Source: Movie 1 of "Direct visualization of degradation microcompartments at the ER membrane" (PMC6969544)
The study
The authors use live-cell fluorescence microscopy and in situ cryo-electron tomography to ask how the protein degradation machinery is arranged inside cells of the unicellular alga Chlamydomonas reinhardtii.

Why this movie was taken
It follows proteasomes over time in living, untreated cells. The cells are the small-celled mat3-4 strain expressing the proteasome cap subunit Rpn11 fused to mVenus (greyscale, brighter where there is more tagged proteasome). They were immobilised on poly-lysine-coated glass. Each image is a maximum-intensity projection of selected planes from a widefield, deconvolved Z-stack (20 planes, 0.4 µm apart), so depth is lost. Stacks were taken once per minute for 14 min (15 time points). Lettered cells appear to be shown one after another, from A to D, with time restarting for each; this order is inferred from the frames. There is no printed clock or scale bar in the frames seen. Coloured arrowheads were added by the authors. mVenus photobleaches during imaging, so general dimming is expected.

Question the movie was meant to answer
How is the proteasome signal distributed in a living cell, and does that distribution stay the same or change over minutes?

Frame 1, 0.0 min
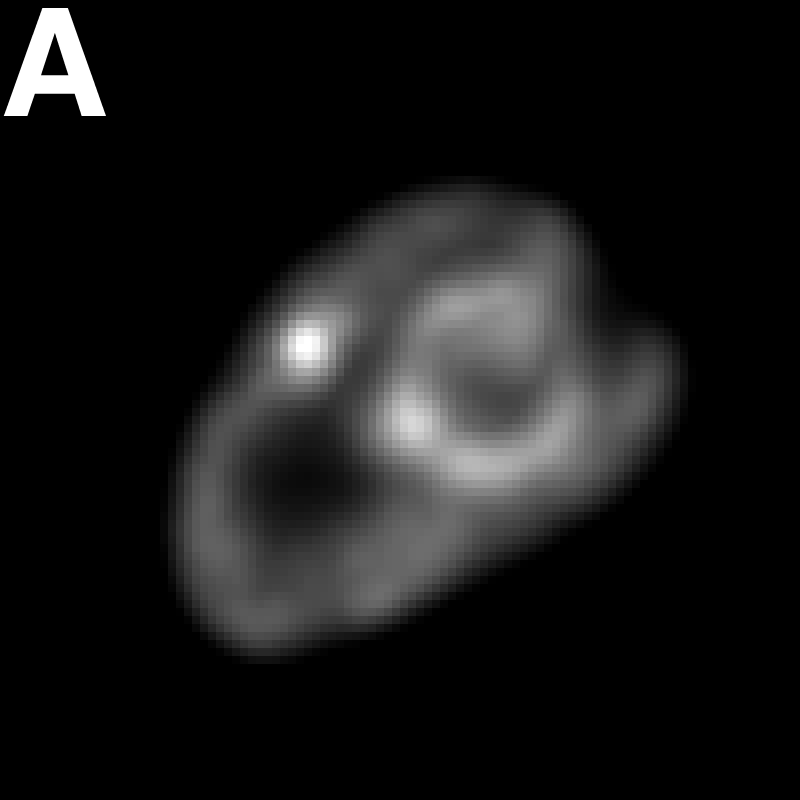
This small Chlamydomonas cell carries mVenus on Rpn11, the deubiquitinase in the 19S cap, which strips ubiquitin from substrates as they are fed into the 20S core for degradation. The signal therefore reports capped proteasomes, though free lid or cap complexes could contribute, and it shows where they are rather than how active they are.

Proteasomes are already unevenly distributed. They fill the cytosol as a dim layer around the cell and concentrate around the nucleus in an uneven ring. Earlier cryo-tomography in this alga found proteasomes tethered at nuclear pores, which fits that rim. The darker area inside it is probably the nucleolus, which generally contains few proteasomes. The large dark region next to the nucleus is probably chloroplast, which uses its own proteases and excludes proteasomes.

Two places stand out: a compact spot on the nuclear rim facing the dark region, and a brighter spot in the cytosol, clearly apart from the nucleus in this projection. The cytosolic spot probably holds many clustered proteasomes, perhaps gathered where misfolded proteins leave the ER for degradation, but aggregates or storage granules could look the same. The time series will test whether such spots persist, move or disperse, in cells under no imposed stress.

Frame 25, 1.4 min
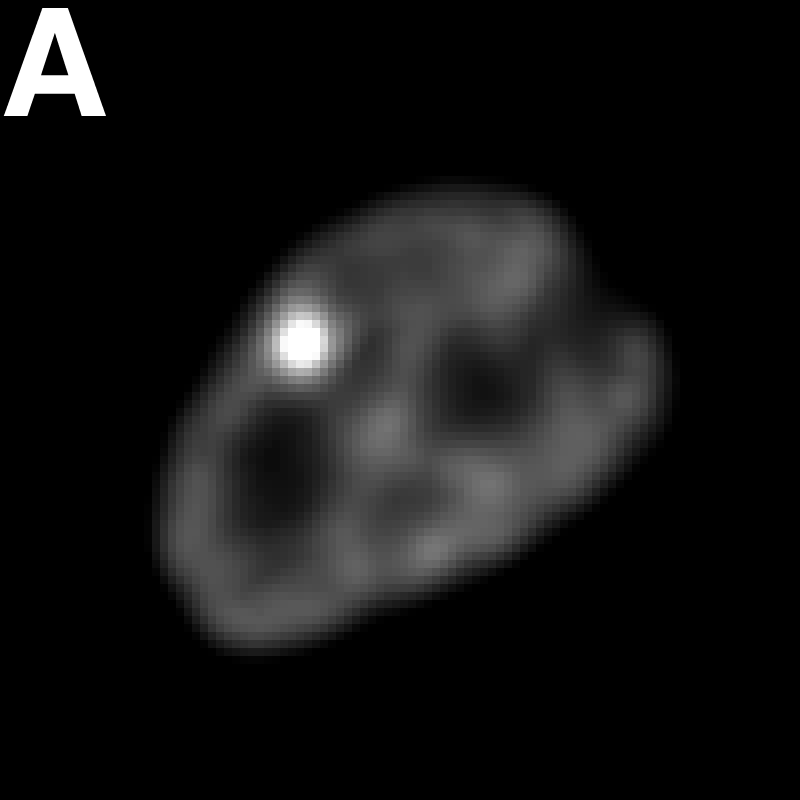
This cell is redistributing its proteasomes: the cytosolic cluster gains signal while the nuclear rim loses it. The cluster first weakened and showed as two foci, then became a single spot that kept brightening and broadening. The foci may have fused, though overlap in projection could look the same. The continued rise after that, against expected bleaching, suggests further recruitment from the mobile pool, unless the cluster moved into better focus.

The nuclear ring became more even midway, then faded and broke into patches, and its compact spot weakened. The peripheral cytosol dimmed much less, so uniform bleaching alone does not explain this. Proteasomes may be leaving the rim, or the nucleus may have shifted or turned relative to the projected planes; transfer from rim to cluster is not shown.

The cluster is therefore dynamic but persistent. At one stack per minute, these changes probably took about 6 min, not the labelled 1.4.

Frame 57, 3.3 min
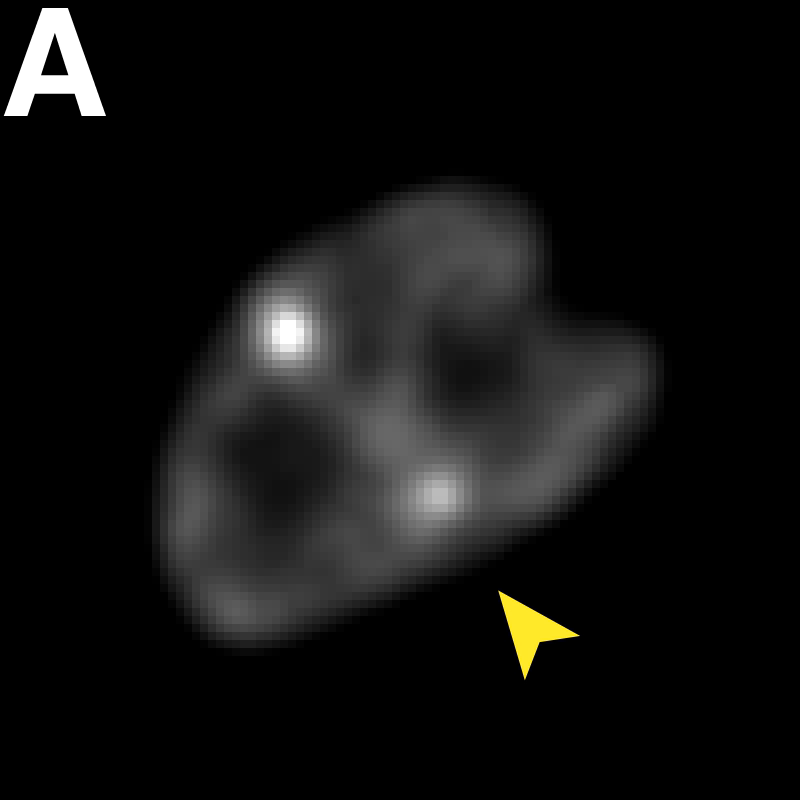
The cell appears to assemble a second proteasome cluster while keeping the first. On the cell side opposite the first cluster, at or beside the faded nuclear rim, Rpn11-mVenus first collects in a broad patch, elongates and brightens, then condenses into a compact focus over about three stacks, probably about 3 min. That speed favours gathering of existing proteasomes over synthesis of new ones. They may be binding local substrates or partners at the nuclear envelope or adjoining ER. The authors mark the focus as newly assembled and projected every plane that contained puncta, so an existing cluster rising into view is less likely, though not excluded.

Once compact, the focus persists and drifts slightly inward. It loses about a fifth of its signal just after its peak, then only fluctuates, so it is retained rather than steadily dispersing. The first cluster also drops as the second reaches its peak, then regains much of its signal over about three stacks and remains the brighter one. Recovery against ongoing bleaching suggests that it takes up proteasomes again from the mobile pool, unless its focus improved. The overlap rules out simple relocation of the whole first cluster, but cannot show whether proteasomes passed between them. Clustering thus looks local and dynamic, without imposed stress.

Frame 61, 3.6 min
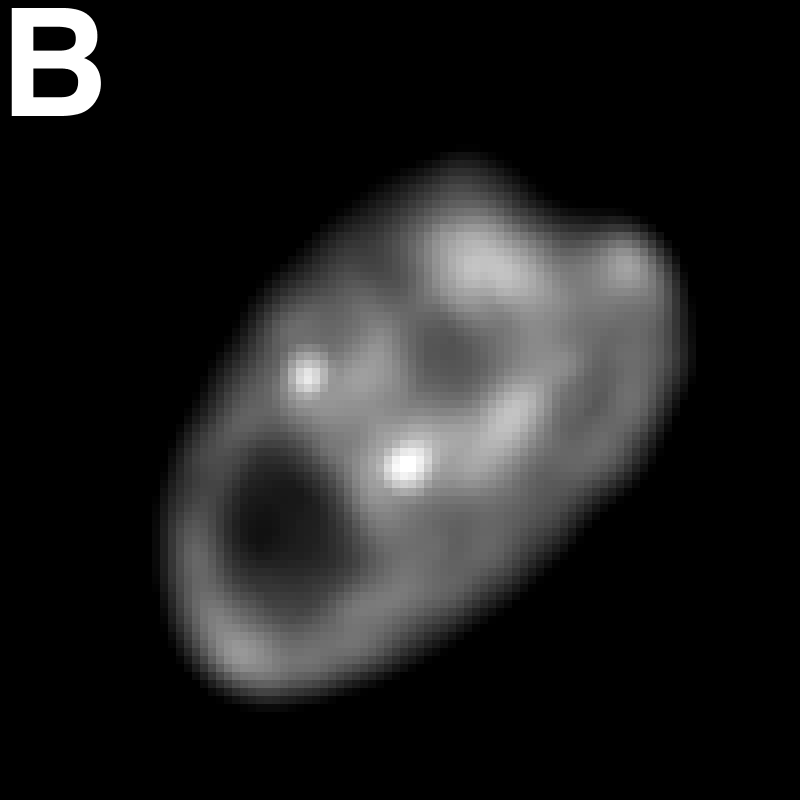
This is a second untreated cell at the start of its own series, so its differences from the previous cell are not changes over time. Its proteasomes follow the same plan: Rpn11-mVenus fills the cytosol, including a thin layer around the large dark region, probably the base of the chloroplast, and concentrates in patches around a darker area that is probably the nucleolus. This nuclear rim stands out more than in the first cell's late frames, though display scaling and accumulated bleaching prevent a direct comparison of amounts.

Two compact foci are already present. The brighter one lies at or beside the nuclear rim, on the side facing the chloroplast; the smaller one sits farther out, probably in the cytosol or near peripheral ER. Finding such foci before this cell's time series begins makes clustering less likely to be peculiar to one cell or caused only by repeated imaging. Broader patches may be rim seen edge-on or thicker cytosol. Whether the foci persist is not yet shown.

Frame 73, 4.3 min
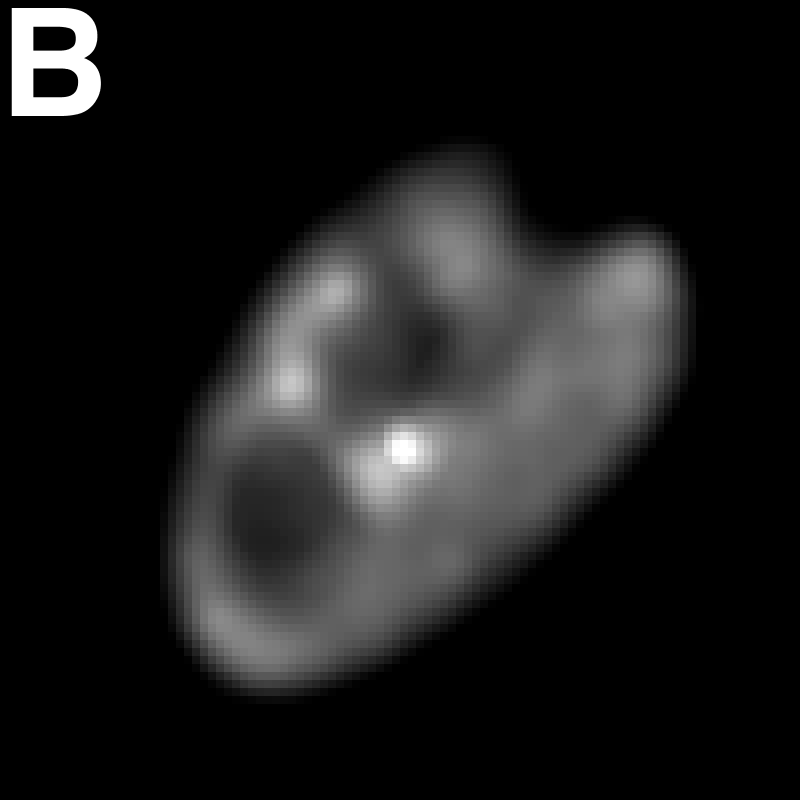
Both of this cell's foci persist across about three stacks, probably 3 min, while proteasomes nearby rearrange, so here too clusters outlast changes in their surroundings. The brighter focus stays compact beside the supposed nuclear rim and gains a broad shoulder toward the chloroplast, which becomes a distinct second lobe. The peripheral focus broadens and dims a little. Farther along the same cell edge, a faint new spot appears, then brightens and joins it through a curved band. Proteasomes may be gathering along a shared surface such as cortical ER, but a tilted sheet of cytosol entering the projected planes could look similar.

The perinuclear patches lose roughly half or more of their excess over the cytosol in the first minute and continue to fade, while the periphery barely changes. This repeats the first cell's pattern, so either proteasomes leave or the nucleus turns. The dark area also widens and deepens toward the foci, which makes my earlier nucleolus reading less secure; it could include another compartment that excludes proteasomes.

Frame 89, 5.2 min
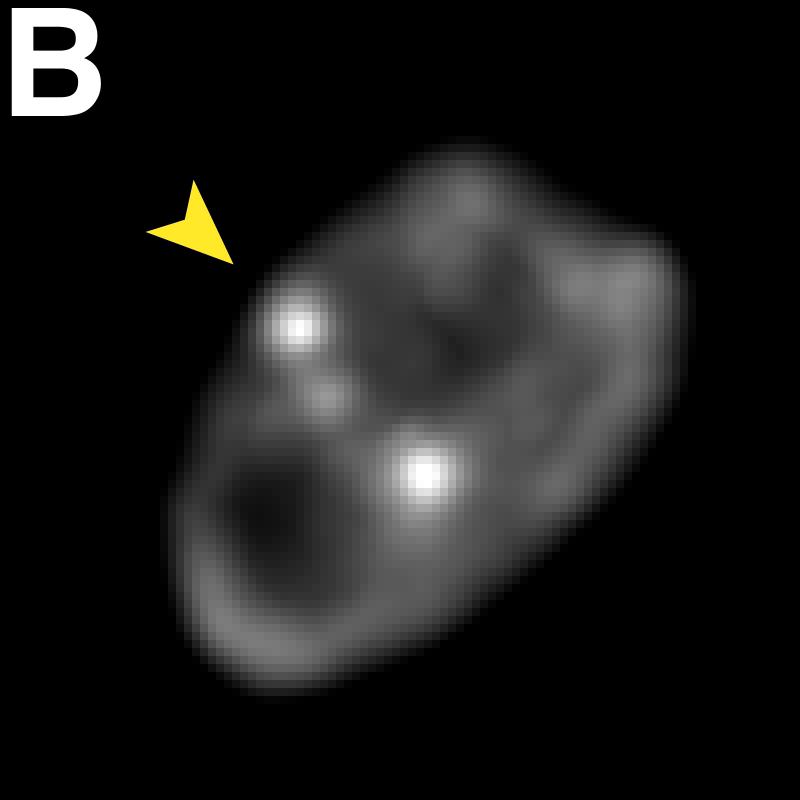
The cell builds a new peripheral proteasome cluster while its older peripheral cluster weakens. Over one stack, the faint spot at the cell edge condenses into a compact Rpn11-mVenus focus (arrowhead), which persists and drifts along the edge for about 3 min more. The older neighbouring focus dims and the band between them fades, so proteasomes may have been drawn from that pool, though no transfer is seen.

The perinuclear focus holds for one stack, dims, is replaced by diffuse signal, then a bright focus returns at nearly the same place within a minute. The arrowed focus stays bright throughout, so whole-cell defocus or bleaching does not explain the loss. The cluster may have dispersed and rapidly reassembled, or moved in depth; leaving the projection is less likely, because the authors projected every plane that contained puncta. Its return coincides with cytosol filling the notch in the cell outline. That notch lies opposite the chloroplast base, at the end where this alga's two contractile vacuoles normally sit [PMC7372795], so it probably marks a vacuole that has just emptied rather than tilting of the whole cell. The displaced cytosol could still have shifted the cluster.

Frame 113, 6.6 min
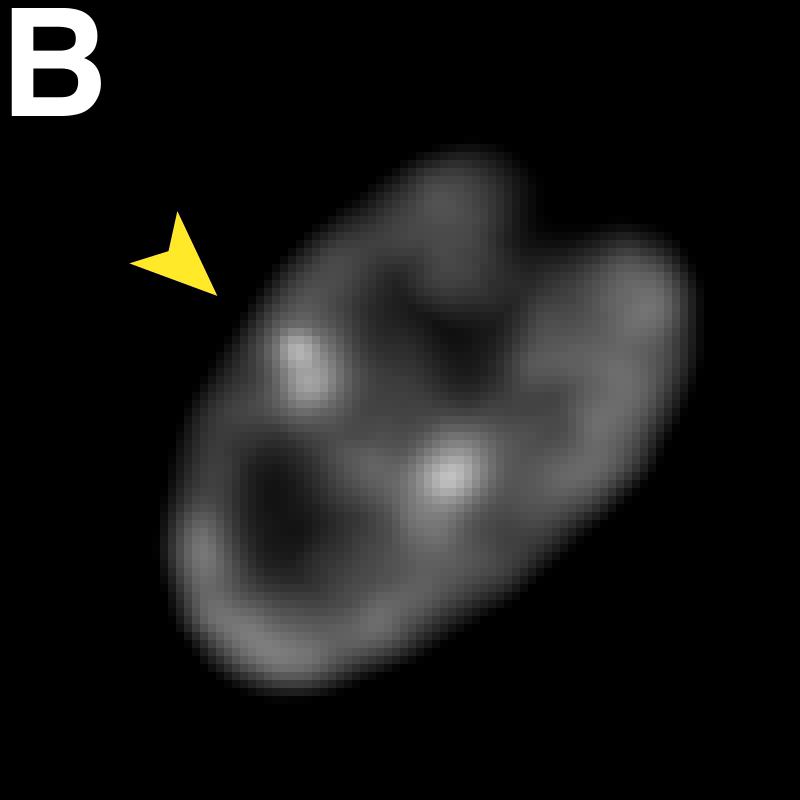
The cell keeps its peripheral proteasome cluster for most of this interval, probably about 6 min, then the cluster loosens. The arrowed focus dims slightly while the weaker one beside it spreads into a short band. Over the next stack the arrowed focus brightens sharply and the neighbour closes up against it as a tail. This could be the two clusters merging, with proteasomes recruited from nearby cytosol, although overlap in depth would look similar. In the last stack the focus drops and stretches into two lobes, so proteasomes may be leaving, or the cluster may be separating or turning out of the projected planes.

The perinuclear focus dims abruptly as the apical notch reopens, but it stays weak when the notch partly refills and was bright beside an open notch earlier in the series. The notch, probably a contractile vacuole filling and emptying, therefore does not account for the focus, and some proteasomes have probably dispersed from it. A faint cytosolic strip between the two dark compartments briefly links both foci, perhaps along a membrane surface, but no transfer is visible.

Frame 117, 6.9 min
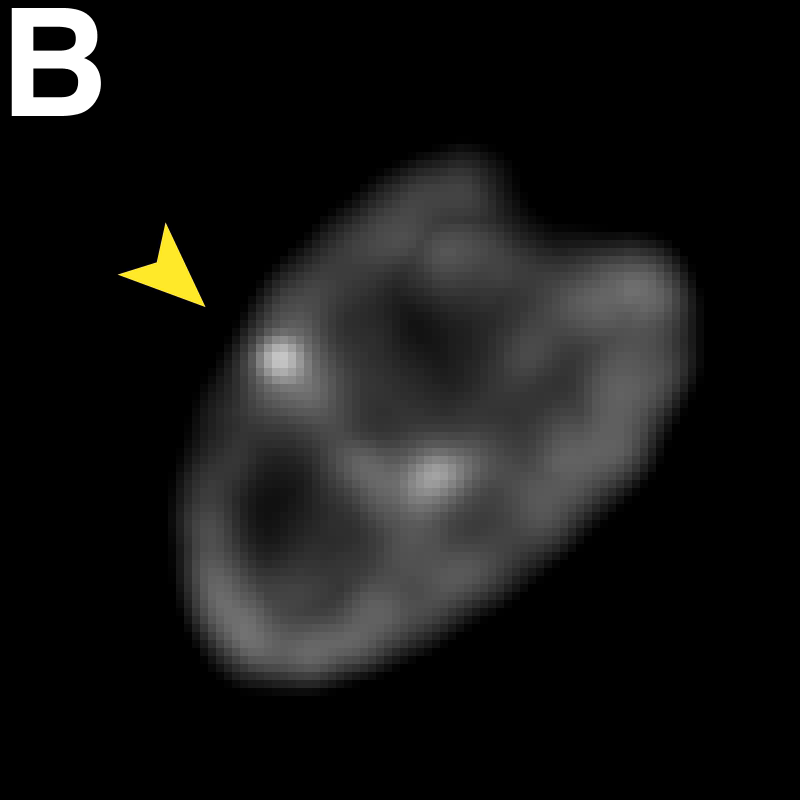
The cell's peripheral cluster tightens again, so the loosening I described in the last note was brief rather than the start of dispersal. Within what is probably a single one-minute stack, the two-lobed Rpn11-mVenus signal becomes one compact, slightly brighter focus nearer the cell edge, with a dim shoulder where the inner lobe lay. Proteasomes from the inner lobe may have rejoined the outer one, or the inner cluster may have dispersed. Two clusters turning into line along the viewing axis could look the same.

The perinuclear focus, which was the brighter of the two a stack ago, dims and shrinks but keeps its place. Opposite changes in the two foci rule out uniform bleaching as the whole cause. The notch also becomes a little shallower and the peripheral cytosol rearranges, so vacuole activity or a small shape change could shift either cluster. The cytosolic strip still reaches toward both foci, but no proteasome transfer along it is visible.

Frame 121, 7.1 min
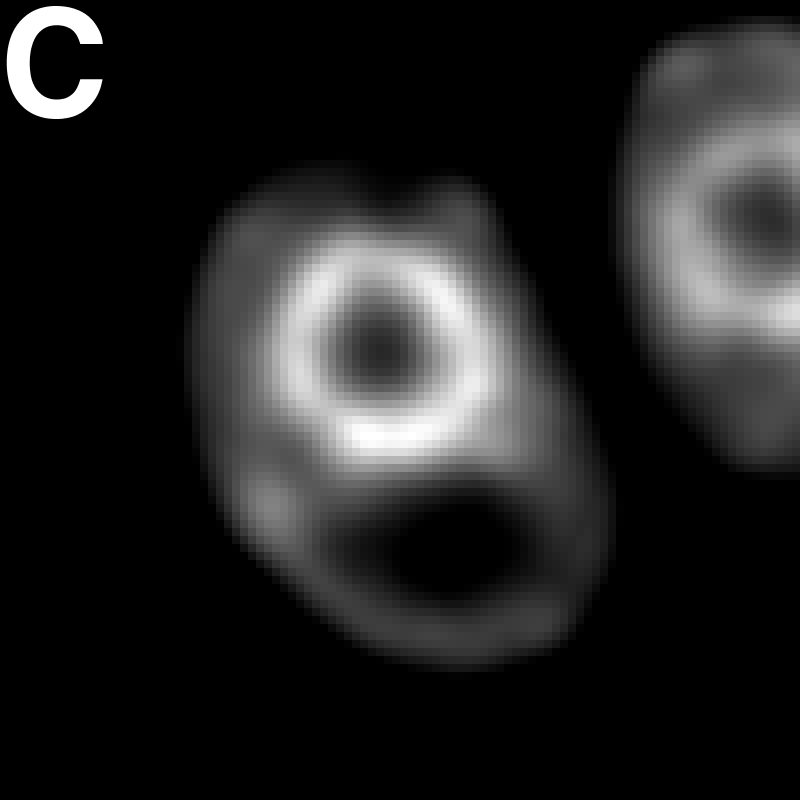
This is a third untreated cell at the start of its own series, so its differences from the previous cell are not changes over time. Its proteasomes are strongly concentrated around the nucleus: Rpn11-mVenus forms a nearly closed ring, far brighter than the thin peripheral cytosol, and part of a neighbouring cell has a similar ring. That fits tethering at nuclear pores, although the ring is too blurred to separate the envelope from nucleoplasm just inside it. The dark centre is probably the nucleolus; seeing it through a maximum projection suggests that the chosen planes cut through mid-nucleus. The larger dark region beside it is probably chloroplast.

The brightest arc of the rim faces the chloroplast, where a cluster may lie against the envelope, but no compact focus separates from it yet. A fainter spot sits in the peripheral cytosol beside the chloroplast. The nuclear rim thus seems to be the main shared pattern, while prominent cytosolic clusters vary between cells, or with the planes projected.

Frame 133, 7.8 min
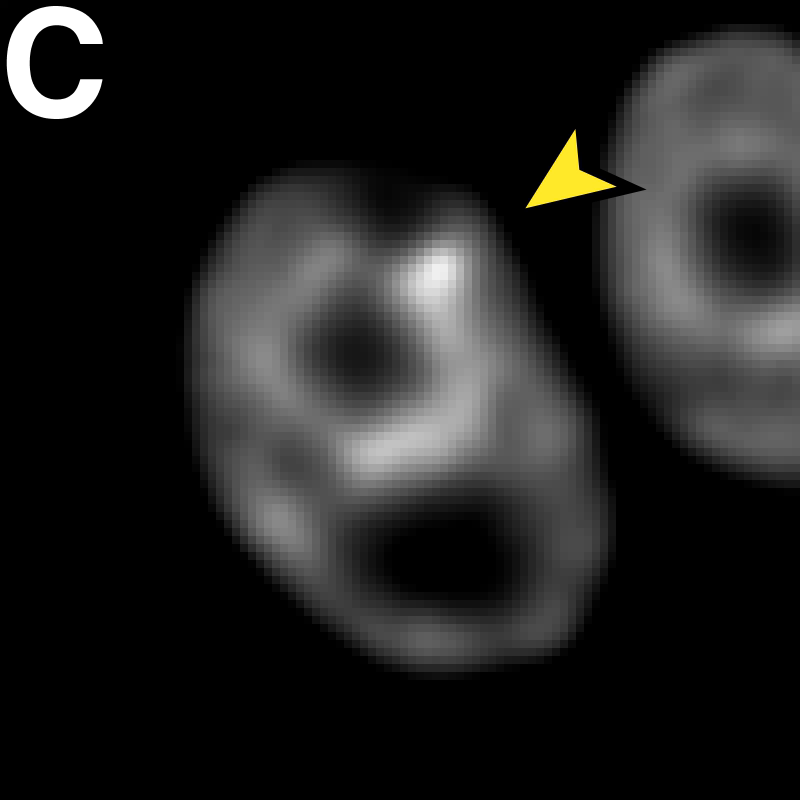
The cell condenses part of its nuclear rim into a compact proteasome cluster while most of the rim thins. Over about three stacks, probably 3 min, the even Rpn11-mVenus ring breaks into patches as its typical brightness falls by about 40%. One side patch stands out for a single stack and then fades with the rest, whereas the arc beside the notch stays nearly as bright as at the start and shortens into the arrowed focus. So the cluster forms there, not on the chloroplast-facing arc where I expected it. Proteasomes already at the rim are probably retained or gathered on local substrates, perhaps at adjoining ER, although envelope seen edge-on could contribute.

The rim fades relative to the cytosol in the neighbouring cell too, and rim loss came early in the first two cells. A shared cause is therefore likely, either release from the envelope under imaging light or focus drift; bleaching or display scaling alone would not change the ratio.

The notch, opposite the chloroplast base, closes and reopens without the rest of the cell turning, as a contractile vacuole would make it do.

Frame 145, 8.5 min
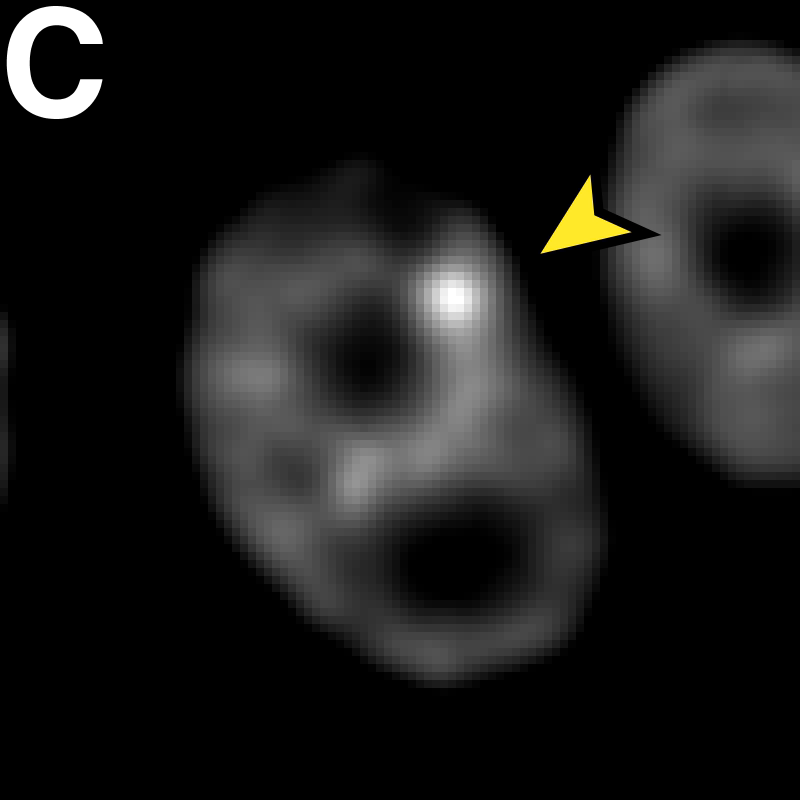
The cell compacts its arrowed cluster further and holds it. Over about three stacks, probably 3 min, the wedge of Rpn11-mVenus at the nuclear edge first dims slightly. Then, within one stack, it loses its tail along the rim and becomes a round, much brighter focus, which persists into the next stack. Meanwhile the cytosol and the neighbouring cell dim, so bleaching or general display scaling cannot explain the growing contrast. Proteasomes may be drawn in from the adjacent rim, as local condensation would do, but a cluster moving into better focus could also sharpen abruptly.

The chloroplast-facing arc fades, spreads into a band reaching toward the cell edge, then leaves a weak spot at its outer end. Whether this is a second cluster forming is unclear after a single stack. The neighbour's rim also continues to fade without forming a comparable focus, which suggests that rim loss alone does not drive clustering, at least in the planes shown.

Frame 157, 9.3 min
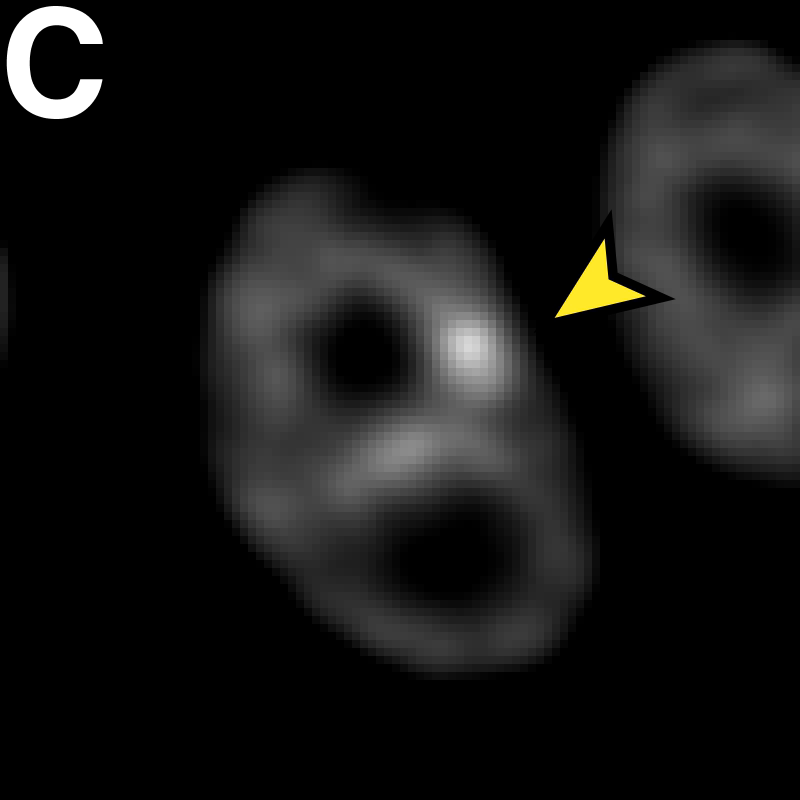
The cell keeps its arrowed proteasome cluster for about three more stacks, probably 3 min, while the cluster's position at the nucleus changes. It stays compact and nearly still for two stacks as it dims modestly, which bleaching could explain. Within the last stack it swings along the nuclear edge toward the chloroplast, keeping about the same distance from the dark centre, and becomes broader. The cluster may slide along the envelope or adjoining ER, or one cluster may disperse as another forms nearby. The chloroplast stays in place, so the cell has not simply turned in the image plane; since the notch reopens in the same stack, tilt or shape change remains possible.

Proteasomes between nucleus and chloroplast shift from an oblique streak to two weak lobes, then one broad band. The weak spot I flagged last time therefore did not mature into a compact cluster. Because this signal and the arrowed focus move around the nucleus in opposite directions, in-plane nuclear rotation alone would not explain both.

